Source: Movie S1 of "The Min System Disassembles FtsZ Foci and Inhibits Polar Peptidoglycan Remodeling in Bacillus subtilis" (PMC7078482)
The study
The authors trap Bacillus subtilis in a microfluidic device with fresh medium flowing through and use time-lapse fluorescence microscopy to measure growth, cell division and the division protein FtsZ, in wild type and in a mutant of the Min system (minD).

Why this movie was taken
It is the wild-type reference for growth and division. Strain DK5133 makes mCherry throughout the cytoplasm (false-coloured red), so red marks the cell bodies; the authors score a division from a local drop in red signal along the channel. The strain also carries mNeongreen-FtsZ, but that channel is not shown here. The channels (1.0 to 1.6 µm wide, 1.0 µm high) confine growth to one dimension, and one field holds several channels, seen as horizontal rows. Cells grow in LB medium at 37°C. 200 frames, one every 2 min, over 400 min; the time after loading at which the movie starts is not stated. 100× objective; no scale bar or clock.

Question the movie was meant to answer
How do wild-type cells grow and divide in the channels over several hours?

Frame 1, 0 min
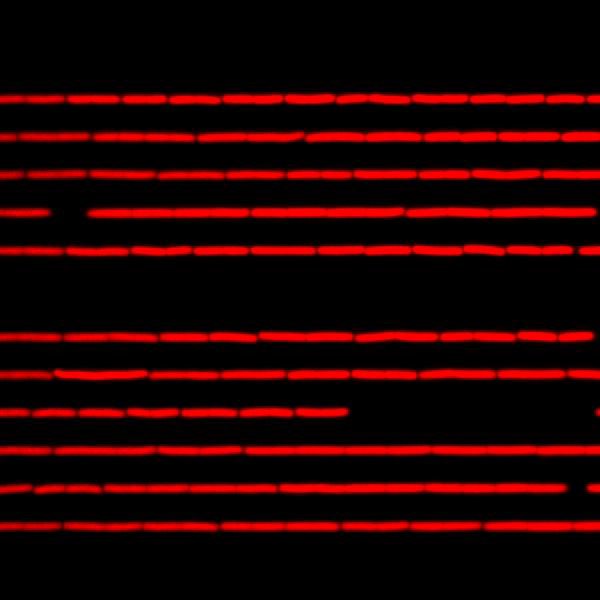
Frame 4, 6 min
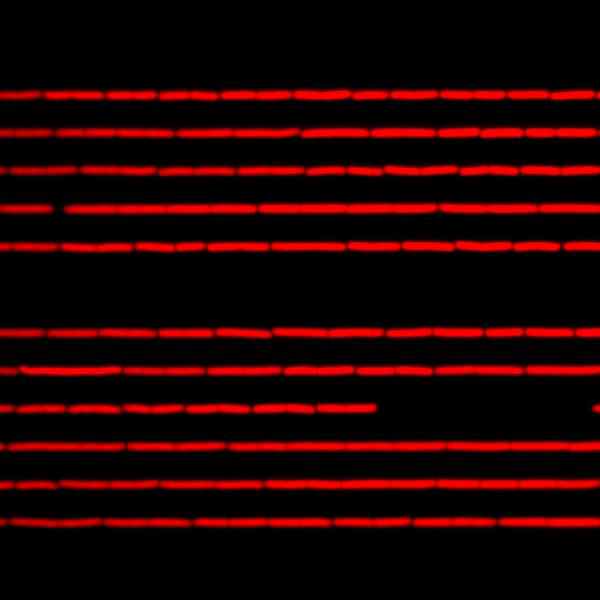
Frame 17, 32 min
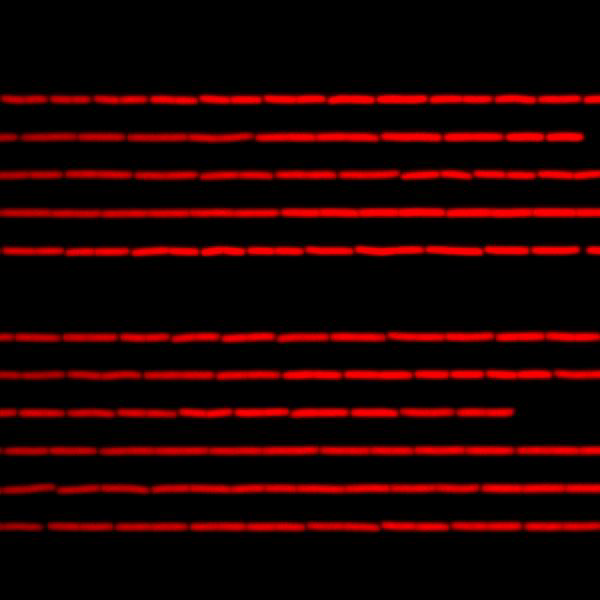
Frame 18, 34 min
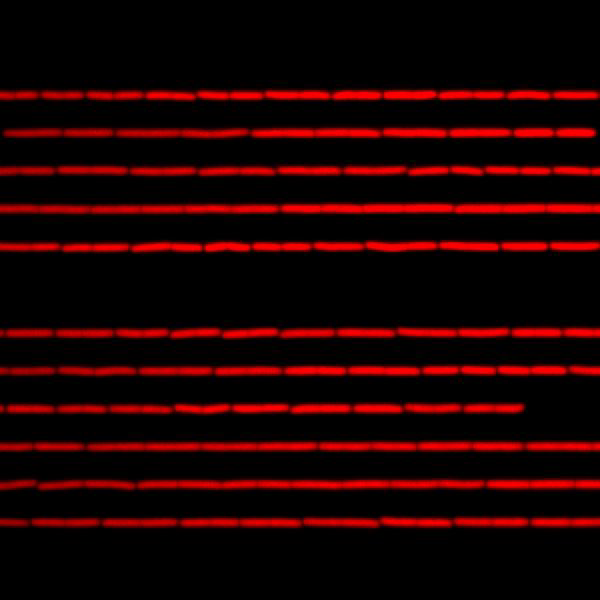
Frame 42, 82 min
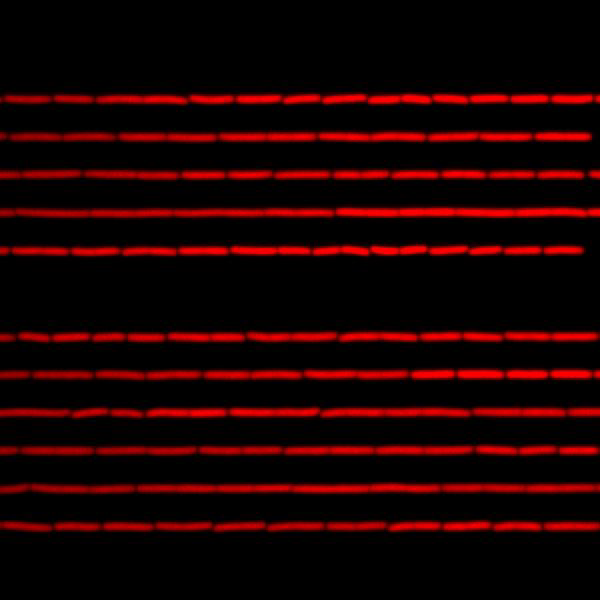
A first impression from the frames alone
A lineage stays chained for about five hours, then its septa open within about 40 min. Frames: the eighth channel shows long stretches with only faint mCherry dips while most neighbouring channels separate readily. Clear breaks then spread through it over about 302-340 min, and it stays mostly separated to the end. It lengthened at a rate similar to other channels while chained. Companion FtsZ movie (from notes): FtsZ bands recurred along the chain, so septation continued while sister separation did not. Established: chaining in B. subtilis can be an epigenetic SigD-OFF state with low LytF/LytC autolysin. Inference: related cells may have switched ON together, or reached an autolysin threshold together. The unusual part is that septa of different ages opened in the same short window.

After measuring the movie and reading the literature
One bacterial channel chains, then separates again
In one growth channel, Bacillus cells that had been separating normally stayed joined for about four hours while growing and building cross-walls as usual, and then cross-walls of different ages began to part at a near-normal rate while the steady channels beside it did not change.

What could not be tested comes first. These movies carry no reporter for motility or wall-splitting genes, lineages were not reconstructed, and the release was seen as a complete cycle in 1 of 11 tracked channels. The cause is therefore inferred.

Bacillus subtilis builds a cross-wall, then splits it. In steady channels of this movie a detectable mCherry dip deepens into a break in 12-22 min, mostly 6-10 min after its FtsZ ring fades.

Channel 8 departs from this, but not as first described. It begins separated. From about frames 15-30, slow septa appear on the right: 0 of 6 opened before 28 min, while 4 of 5 on the left opened in 16-20 min. The slow state then fills the view for about four hours, some seven doublings at 33-35 min. Z-rings keep turning over, but opening follows Z-ring loss by 66-90 min. Of 42 septa born in this phase, none opened before 30 min, 6 opened at 72-110 min, and 36 left the field unopened. Separation was slowed and not abolished.

At frames 147-160 eight septa opened. Four were new; four pre-dated the window, aged 92, 72, 54 and 30 min. For septa younger than an hour, openings rose from 0 in 966 septum-minutes to 6 in 82. For older septa the change is unclear: 6 in 222 before, 2 in 22 during. A fixed delay is excluded; full release of all ages is not demonstrated. The window was also chosen after seeing the data.

Artefacts fail: steady channels do not change in the same frames, drift is small and saturation is worst when channel 8 is clearly separated. A transient local cue remains possible.

Chained rows occur in both independent movies analysed, 3 of 11 and 2 of 10 rows. Channels 4, 9 and 10 of the main movie begin chained and recover at other times, which loading recovery could also explain.

The best explanation is the known reversible chaining state. Kampf 2018, the nearest paper opened, shows motility and biofilm promoters switching in microfluidic cells and links SigD genes to chain separation, without septum timing in the passages read. Norman 2013 and Chai 2010, probably closer, could not be opened.

The source paper does not report it in the text searched or figures viewed; timings are shown as single populations. What is left is modest: a per-septum clock through one entry and exit, suggesting that current cell state, more than septum age, governs parting for septa up to an hour old.

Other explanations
1) Fixed delay after each septum's own Z-ring: rejected; channel 8 delay rises from 14 to 66-90 min and falls to 6-12. 0.03.
2) Focus, drift, bleaching, saturation: rejected as main cause. Steady channels in the same frames keep 12-22 min; drift +/-4 px, no repeated frames; saturation is worst in frame 1, when channel 8 shows deep dips. 0.03.
3) Channel mechanics or a local flow/medium cue: one channel shows both states, and both at once at onset, so fixed geometry fails; a transient local cue at release is not excluded. 0.12.
4) Filamentation or failed septation: against it, dips at neighbour-like spacing and Z-ring loss continue; no membrane dye, so septum closure is inferred. 0.04.
5) Replacement of the chain by a separated lineage: 4 septa born before frame 147 opened in place. 0.03.
6) Loading recovery (~3 h adjustment): could explain channels 4, 9, 10, which begin chained; not channel 8, which enters later.
7) Only the age of slow septa catching up: fits the 92 and 72 min openings; does not fit those at 54, 30 and 20-26 min.

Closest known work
Nearest opened: Kampf et al. 2018, PMC6123443 (passages). Same: B. subtilis in LB at 37 C in microfluidic chambers, single cells tracked for hours, with on/off switches of Phag (motility) and PtapA (biofilm); it states SigD-dependent genes are needed for motility and cell chain separation. Differs: promoter reporters, hag deletion, frames every 8 min; no septum ages or opening delays in the passages read. Left as new: per-septum delay from Z-ring loss to opening through one entry and exit.
PMC11187747 (passages): model of SinI-SinR-SlrR pulses; no septa in passages read.
PMC13277317 (abstract only): chained versus motile state and SigD autolysins.
Probably closer but NOT opened (not in collection): Norman 2013 (PMC4019345), recalled as timed chains of about 7-8 generations in microchannels; Chai 2010 Genes Dev (PMC2854391) and Chai 2010 Mol Microbiol (PMC2998389), titles on the epigenetic switch for daughter separation and its reversal. They may already contain the synchronous break-up.

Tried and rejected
Rejected: chained from frame 1; my own earlier wording 'seven septa, 92 to 20 min' as proof of joint release, because there were 8 and only 4 pre-dated the window, and the >60 min class shows no clear change. Also rejected: fixed delay, focus/drift, saturation, replacement. First tracking script gave no output (replaced by 22). Median depth over all junctions was too noisy because nascent dips are mixed in. Four attempts on prior papers failed (the id in 33 was a guess).

